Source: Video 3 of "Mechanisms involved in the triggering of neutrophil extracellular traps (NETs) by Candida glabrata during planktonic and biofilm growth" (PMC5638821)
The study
The authors co-culture neutrophils purified from human blood with C. glabrata, grown either planktonically (free cells) or as biofilm, and test how the neutrophils respond and by what mechanisms.

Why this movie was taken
It gives a closer view of propidium iodide-stained material in a later-stage co-culture with planktonic yeast. It shows the images of Video 2 with the fluorescent channels only, so there is no brightfield and unstained yeast are not expected to be visible. Green: Calcein AM, loaded into the neutrophils beforehand and retained by viable cells. Red: propidium iodide, which stains free DNA and is excluded by viable cells. Red arrows at the start mark groups of propidium iodide-labelled C. glabrata. Single panel, 20x objective, no inhibitor mentioned. Imaging covers about 2.5 to 3 h of co-culture, one image per minute, compiled at 5 frames per second (the legend also says 1 h of imaging; the methods say 30 min). No clock or scale bar is visible in the frames seen.

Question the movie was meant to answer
What happens over time to the propidium iodide-stained groups of C. glabrata, and how do they relate to the nearby neutrophils?

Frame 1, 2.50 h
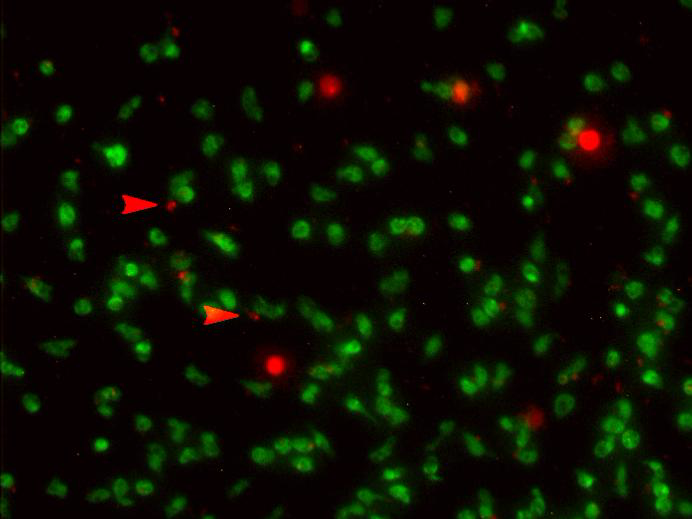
Human neutrophils are sharing a dish with planktonic Candida glabrata, a small yeast that grows as budding cells rather than hyphae. Neutrophils normally crawl to such targets, recognise wall sugars and opsonins, engulf them, and kill them with oxidants and granule proteins; they can also release DNA traps.

After about 2.5 h most neutrophils are still viable: their esterases have converted Calcein AM to calcein, and intact membranes retain it. Many are elongated or irregular, as crawling or spreading cells are, and others are rounded or clustered. Some have dim centres, possibly nuclei or phagosomes holding unstained yeast, which this movie cannot show directly.

A few neutrophil-sized bodies stain intensely with propidium iodide, most likely neutrophils whose membranes have failed; their compact, round signal gives no clear sign of spread DNA traps. The much smaller stained specks, including both arrowed groups, fit yeast with permeable walls and membranes, probably dead, although released DNA stuck to yeast could look similar. Both arrowed groups lie against or very near calcein-retaining neutrophils, and other specks overlap calcein signal, which in projection could mean uptake or mere contact. The coming frames test whether neutrophils leave, carry or internalise this material.

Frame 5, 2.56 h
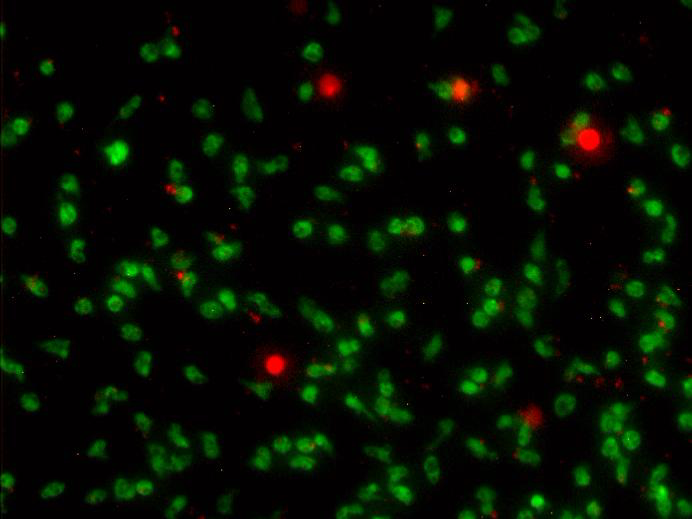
The neutrophils are crawling and reshaping within about one minute, because the opening image is held and this is the next one, and one cell is apparently shifting stained yeast. The upper group has moved just under one neutrophil width along the flank of the rounded cell it touched, while that cell stayed put and its overlapping neighbour pulled away. Because the large propidium iodide-positive bodies did not move, stage drift cannot explain this; adhesion to receptors coupled to a contracting actin cortex probably can, although either neutrophil could have done the pulling.

The lower group has stayed in place, but its neighbour has changed shape, its calcein now curving around a dark space beside the yeast. This could be a forming phagocytic cup or cytoplasm around an unstained yeast; the stained group itself still looks outside.

Nearby, an elongated neutrophil has become more compact, and stained specks that overlapped it now show at its edge, so overlap alone did not prove uptake. Calcein retention shows that the contacting neutrophils remain viable.

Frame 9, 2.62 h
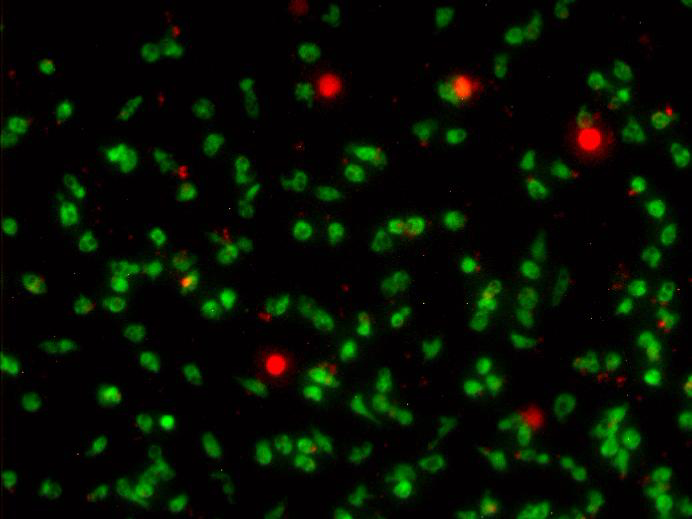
Neutrophils are now pulling stained yeast around by repeated contact, and one may have taken some in. In a cluster lying between the upper and lower groups, the yeast shifts steadily into the outline of its adjacent neutrophil, which becomes more compact, until propidium iodide and calcein signals coincide. This fits engulfment driven by actin closing around the target, but yeast lying above or below the cell would look the same.

The upper group slips quickly between two neutrophils, then stays there, separated from the rounded cell whose flank it had followed. The lower group is touched, left and touched again within minutes, ending about half a neutrophil width away and still outside. The curved calcein noted earlier therefore did not become a completed cup around this group.

Such brief engagements probably reflect adhesion too weak or yeast clumps too large for immediate uptake. The contacting neutrophils retain calcein, and the large propidium iodide-positive bodies remain fixed without visibly spreading DNA.

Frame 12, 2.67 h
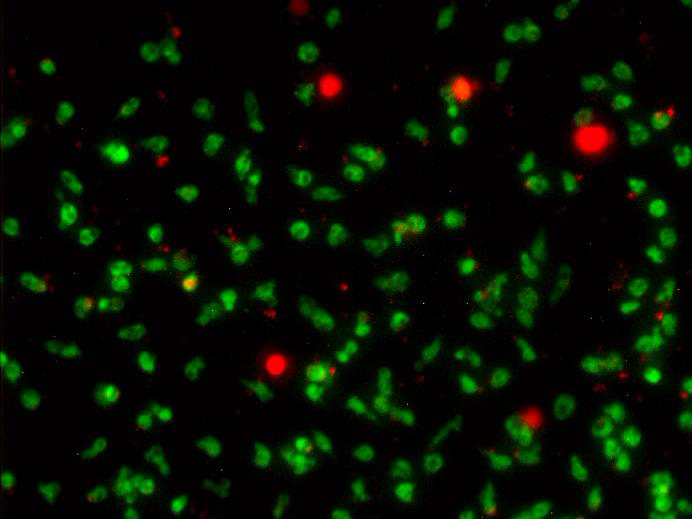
One large propidium iodide-positive body, probably a dead neutrophil, bursts between 2.64 and 2.66 h: its sharp, smooth disc becomes a blurred cloud about one third wider. In the unsaturated companion images its peak signal falls by about 30% while its total rises by less than a tenth, so much the same DNA now fills nearly twice the area. Chromatin probably expanded suddenly as a nuclear or cell boundary gave way. In other work swelling chromatin breaks both envelopes during trap release (PMC6138659), but lysis after another kind of death would look alike, and no strands show. The other bodies do not spread at that moment, which argues against a focus change; they only brighten, as dye uptake or slow equilibration would do.

Meanwhile one neutrophil tows the upper yeast group without engulfing it. As this cell retracts from the rounded neutrophil nearby, the yeast trails behind by nearly one and a half neutrophil widths at a fairly even pace, probably through adhesion receptors linked to actin and myosin.

In the neutrophil that may have taken up yeast, the propidium iodide signal shifts from the edge to near the centre of a rounded, calcein-retaining cell. This strengthens the case for engulfment, though projection still leaves yeast above or below possible. The lower group's neighbour crawls around it, yet the group stays outside.

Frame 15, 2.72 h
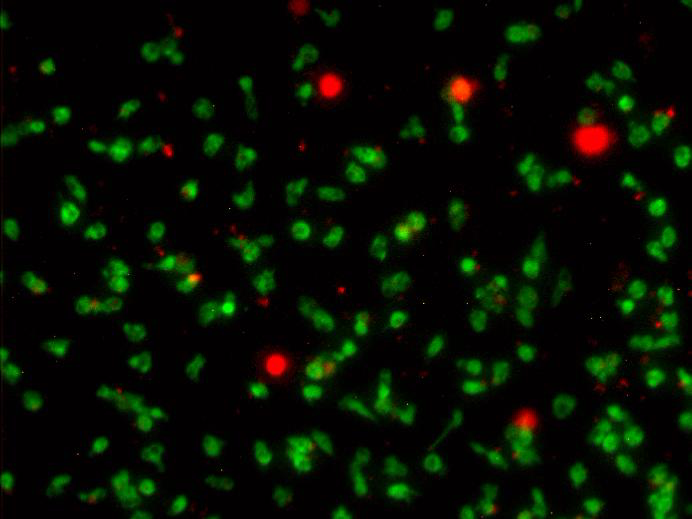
Both arrowed yeast groups are now being dragged by live neutrophils without being engulfed. The lower group, previously touched and left, shifts about half a neutrophil width behind its retreating neighbour, then slips sideways along that cell's edge. The upper group moves a little over half a neutrophil width in small steps, and stays at the edge of a neutrophil that keeps reshaping. Adhesion is thus probably strong enough to transmit cell pulling, while membrane closure around the clump fails.

The suspected engulfment now looks less certain: the propidium iodide signal moves from the middle of that neutrophil to its edge within two minutes, as calcein spreads to the other side. Yeast attached to the cell's upper surface would explain this, although a phagosome displaced during crawling could too.

Elsewhere, a neutrophil draws its body away from a thin tail, probably a rear still stuck down. The burst body keeps its blurred outline and loosens only slightly further, so its DNA remains local and shows no threads reaching the yeast.

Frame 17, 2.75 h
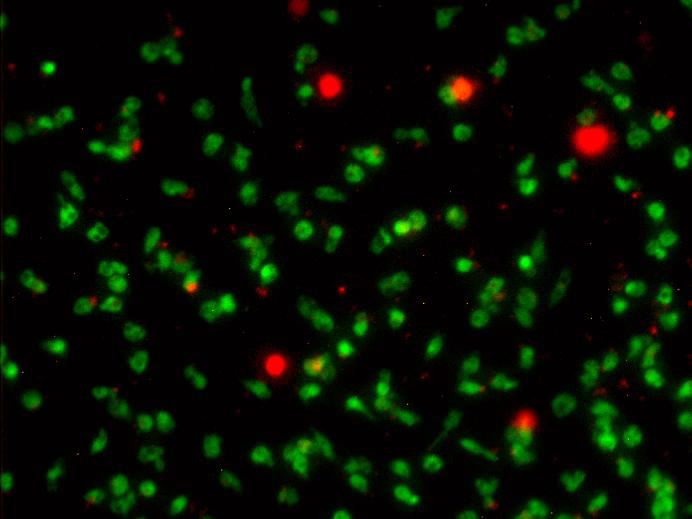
Live neutrophils still handle stained yeast without clearly retaining it. The upper group's carrier changes course: it joins a different, strongly calcein-loaded rounded neutrophil, not the one it left earlier, and hauls the yeast with it by nearly two neutrophil widths in two minutes, so the group ends against that cell cluster. The lower group follows its neighbour about half a neutrophil width in the first minute, then nearly stops as that cell moves on and rounds up, as if adhesion had slackened.

In the suspected engulfment, the propidium iodide signal crosses from one pole of the neutrophil to the other while the cell shifts the opposite way. The neutrophil is probably crawling over or under attached yeast, though a mobile phagosome remains possible. Another neutrophil, the rounded cell that first flanked the upper group, crawls off faint stained material that had overlapped it and leaves it almost in place, again showing contact rather than uptake.

The burst body stays diffuse, and the other large propidium iodide-positive bodies stay compact.

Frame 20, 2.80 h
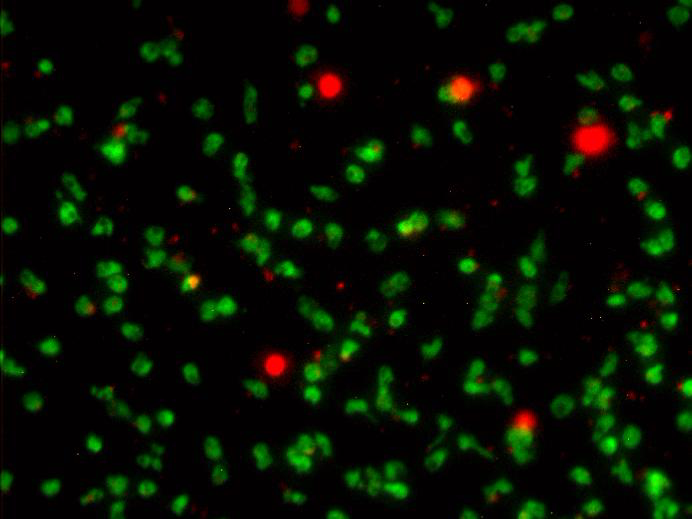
Live neutrophils keep passing stained yeast across their surfaces without clearly taking it in. The upper group travels steadily through the cell cluster it had reached, just over one neutrophil width in three minutes. Its propidium iodide overlaps calcein midway, then re-emerges on the far side between two cells as one shifts the opposite way and the other becomes compact. Transport over or between cells by adhesion and cortical actin flow probably explains this better than a phagosome, though brief uptake and release cannot be excluded.

The lower group again follows its neighbour, most of a neutrophil width in two minutes, then stops while that cell elongates away, so the tether has probably slackened again.

At the suspected engulfment, the neutrophil body swings around nearly stationary yeast to its other side, favouring surface attachment, although their signals still overlap. Beside a compact large body, a stained speck that had overlapped a rounded neutrophil moves to its edge over two minutes and then sits clear of its calcein outline, as either expulsion or loss of a surface-bound yeast would look. Another neutrophil rounds up onto faint stained yeast, possibly beginning uptake. The burst body remains a diffuse cloud without threads.

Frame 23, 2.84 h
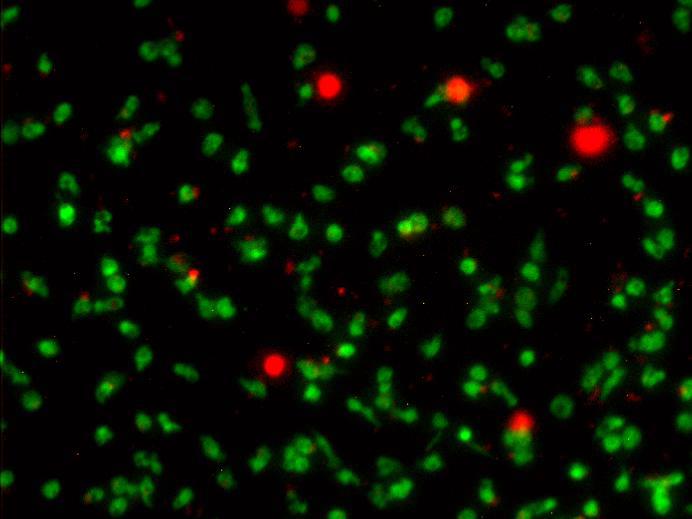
Yeast handling remains superficial, and the suspected engulfment now looks most like attachment to the cell surface. Over three minutes its propidium iodide signal moves outward until part projects beyond the calcein outline, while the neutrophil body barely shifts. A closed phagosome should stay within that outline, so the earlier evidence for uptake is further weakened.

The lower group, left behind when its neighbour elongated away, follows that neutrophil again, steadily and by just over one neutrophil width. The cell leads throughout with little visible calcein between them, so a thin membrane tether may transmit the pull; live neutrophils are known to hold microbes with such tethers (PMC7014225). The upper group moves much less as an adjacent neutrophil stretches away.

In at least two other viable neutrophils, stained material that overlapped the cell reappears at its edge. Elsewhere, one neutrophil compacts around faint stained material that then stays within its outline, so uptake there remains possible. The burst body stays diffuse, while another large stained body shifts slightly together with the neutrophils against it, so the bodies are not all firmly fixed.

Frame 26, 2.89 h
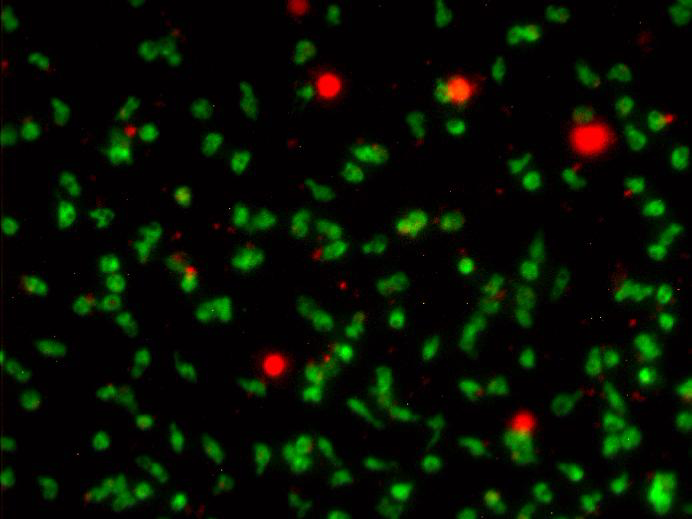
Neutrophils keep pulling on the yeast, and a second viable cell now raises the possibility of uptake. This is the rounded neutrophil that first flanked the upper group, not the suspected engulfment. Its fainter propidium iodide signal lies at the edge for a minute, then falls within a compact calcein outline and stays there for the next image. Engulfment could explain this, but yeast pulled over or under the cell would look the same. In the suspected engulfment itself the stained yeast stays at one end and largely outside the calcein outline, so surface attachment still fits best there.

The lower group trails its migrating neutrophil by more than one and a half cell widths, fastest in the first minute. Midway the leading cell touches another neutrophil, and when the two part again the yeast lies against the rear of one of them, so a handover between cells is possible. The upper group shifts less than half a cell width, held between a neutrophil cluster and a neighbour that stretches and then rounds up.

The burst body remains a diffuse cloud.

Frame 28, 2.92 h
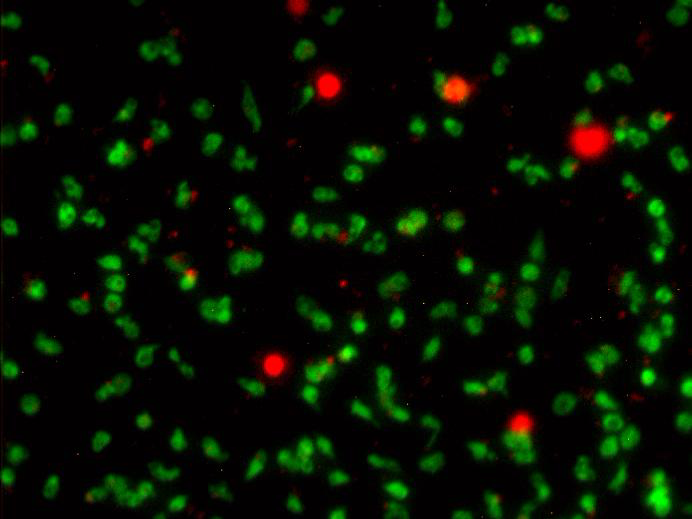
Neutrophils are hauling both arrowed yeast groups in steps. The upper group barely shifts while an adjacent neutrophil elongates away, then is drawn to that cell's tail, just over one neutrophil width, in the second minute. The lower group moves farther with the same delay: it creeps less than half a cell width, then jumps about one and a half as its elongated neutrophil advances and shortens. This fits yeast stuck near the cell rear, pulled when actomyosin retracts it.

In the second candidate for uptake, the neutrophil that first flanked the upper group, the propidium iodide signal reaches the edge within a minute and then protrudes outside the calcein outline, so its brief containment was probably overlap rather than a closed phagosome. The original suspected engulfment hardly changes, its yeast still projecting from one end.

Near a compact large stained body, a rounded neutrophil stretches to a faint speck, then rounds up with that signal overlapping its calcein: possible new uptake, or yeast drawn onto its surface. The burst body stays diffuse and spreads little further.

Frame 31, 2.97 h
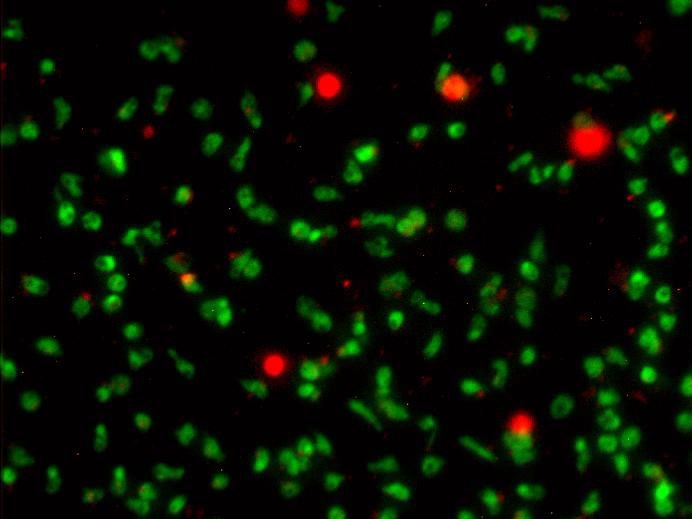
A neutrophil now tows the upper yeast group and then lets it go. The departing cell pulls the group just over one cell width in two minutes through a thin, dim tail; in the third minute a gap opens and the freed yeast slides back by less than half a cell width, as it would if a stretched tether failed. The lower group still follows its neutrophil, most of a cell width in the first minute and half a width in the last, as that cell stretches away.

In the suspected engulfment, propidium iodide overlaps the compact calcein outline after one minute, then holds at one pole for two minutes while the cell extends the other way. A rounded neutrophil near a compact large body does much the same, so its possible uptake loses support. Rearward cortical flow, which collects bound particles at the rear of crawling leukocytes, could explain this, though a phagosome at the rear could too. The neutrophil that first flanked the upper group rounds up under its yeast, but their full overlap lasts only a minute.

Elsewhere, a cluster draws one speck onto its edge while a nearby untouched speck stays put, pointing to contact forces rather than drift. The burst body remains diffuse.

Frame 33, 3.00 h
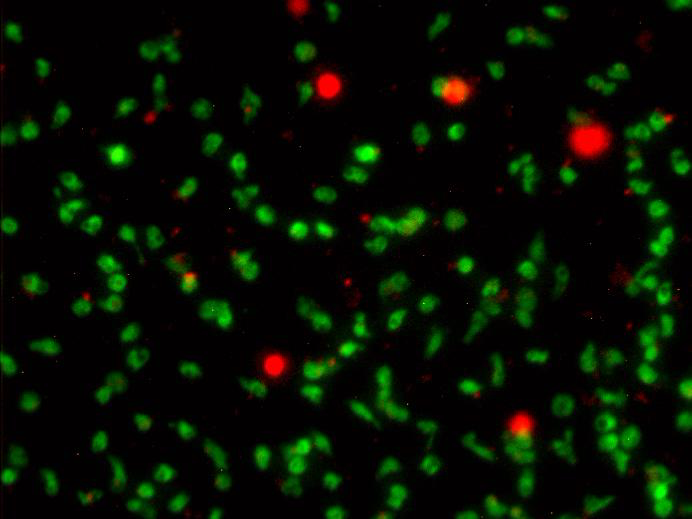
Neutrophils are still towing stained yeast rather than clearly ingesting it. The lower group's elongated neutrophil shortens and draws it about half a cell width toward itself in the first minute, then holds it against its end. The upper group, free a minute ago, is caught again: it jumps nearly one cell width toward the neutrophil that had released it, then shifts sideways as that cell stretches away with a dim tail reaching toward the yeast. A rear adhesion or membrane tether, pulled by actomyosin, probably explains both, and the regrip shows that release need not be final.

In the suspected engulfment, propidium iodide again overlaps a compact calcein outline for only one image before returning to one pole. The neutrophil that first flanked the upper group elongates as its signal crosses to the opposite end, which also favours surface attachment.

One neutrophil stretches beside a diffuse stained patch that stays in place, showing contact but no clear uptake. The possible uptake beside a compact large body gains no support, because its signal remains at the cell edge. After about half an hour the burst body is still a diffuse cloud with no strands, so its DNA has expanded without visibly entangling yeast or neutrophils.

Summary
Neutrophils find yeast by crawling, bind it through receptors linked to actin, and either engulf it or carry it on their surface. At 2.50 h most neutrophils here retained calcein, and they still did at 3.00 h. The small propidium iodide-positive specks were probably dead yeast, and both arrowed groups lay against or near viable neutrophils. From then on the neutrophils reshaped every minute, gripping, towing and releasing this material. The upper group was hauled away from its first rounded neighbour, into a second cell cluster at 2.75 h, through it by 2.80 h, and out again from 2.92 h. The lower group followed neutrophils in steps across the field. A third group stayed with one neutrophil but moved repeatedly between overlap and edge, and a fourth, fainter one did the same on another, so surface attachment remains likelier than a closed phagosome. Of six large stained bodies, probably dead neutrophils, one burst into a diffuse cloud of DNA between 2.64 and 2.66 h; none formed visible strands.

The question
The movie answers partly. Viable neutrophils moved the stained groups, which shifted when adjacent cells crawled or retracted and slowed or stopped when those cells left. From 2.50 to 3.00 h the upper group moved about five cell widths net and the lower about eight. An isolated speck moved less than half a cell width from 2.67 to 3.00 h, arguing against drift or flow. The video's legend describes release of tethered groups, and the clearest case is the upper group: towed behind a neutrophil's tail, it was left free at 2.97 h, then caught again within a minute. A speck that had overlapped a neutrophil also came to lie outside it by 2.80 h. Neither arrowed group was clearly engulfed or dispersed. The movie cannot show whether brief overlaps were uptake, whether neutrophils killed this yeast, or whether its stain includes released DNA.

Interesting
First, the same yeast material was gripped and let go repeatedly without lasting uptake. The stained clumps are about half as wide as a neutrophil and, in the matching brightfield images, lie among many unstained yeast, so the whole clump may be too large or too firmly linked to engulf. They may instead have been expelled after uptake, as macrophages do with *C. albicans* (PMC3430864), or held by thin membrane tethers, which live neutrophils use to bind microbes (PMC7014225). I am confident of the towing but unsure of its cause. Confocal stacks with an outside-only yeast stain, earlier imaging and varied clump size would test this.

Second, the burst body kept much the same total signal, rising by less than a tenth, while its width grew by a third in one minute and by about half in all, so its DNA probably expanded rather than merely stained more strongly. Swelling chromatin breaks the nuclear and cell membranes in trap release (PMC6138659), but plain lysis after death is possible. The other five bodies brightened steadily, the faintest more than threefold, which could mean progressive leakiness or slow equilibration of dye added just before imaging. One of them also shifted about two thirds of a cell width alongside neutrophils. Histone and elastase labels, with dye added earlier, would separate these.

Third, viable neutrophils remained against several large bodies throughout. This could be dead-cell clearance, adhesion or chance; I have low confidence in clearance. Tracking residence times against random positions, with labelled dead neutrophils, would test it.

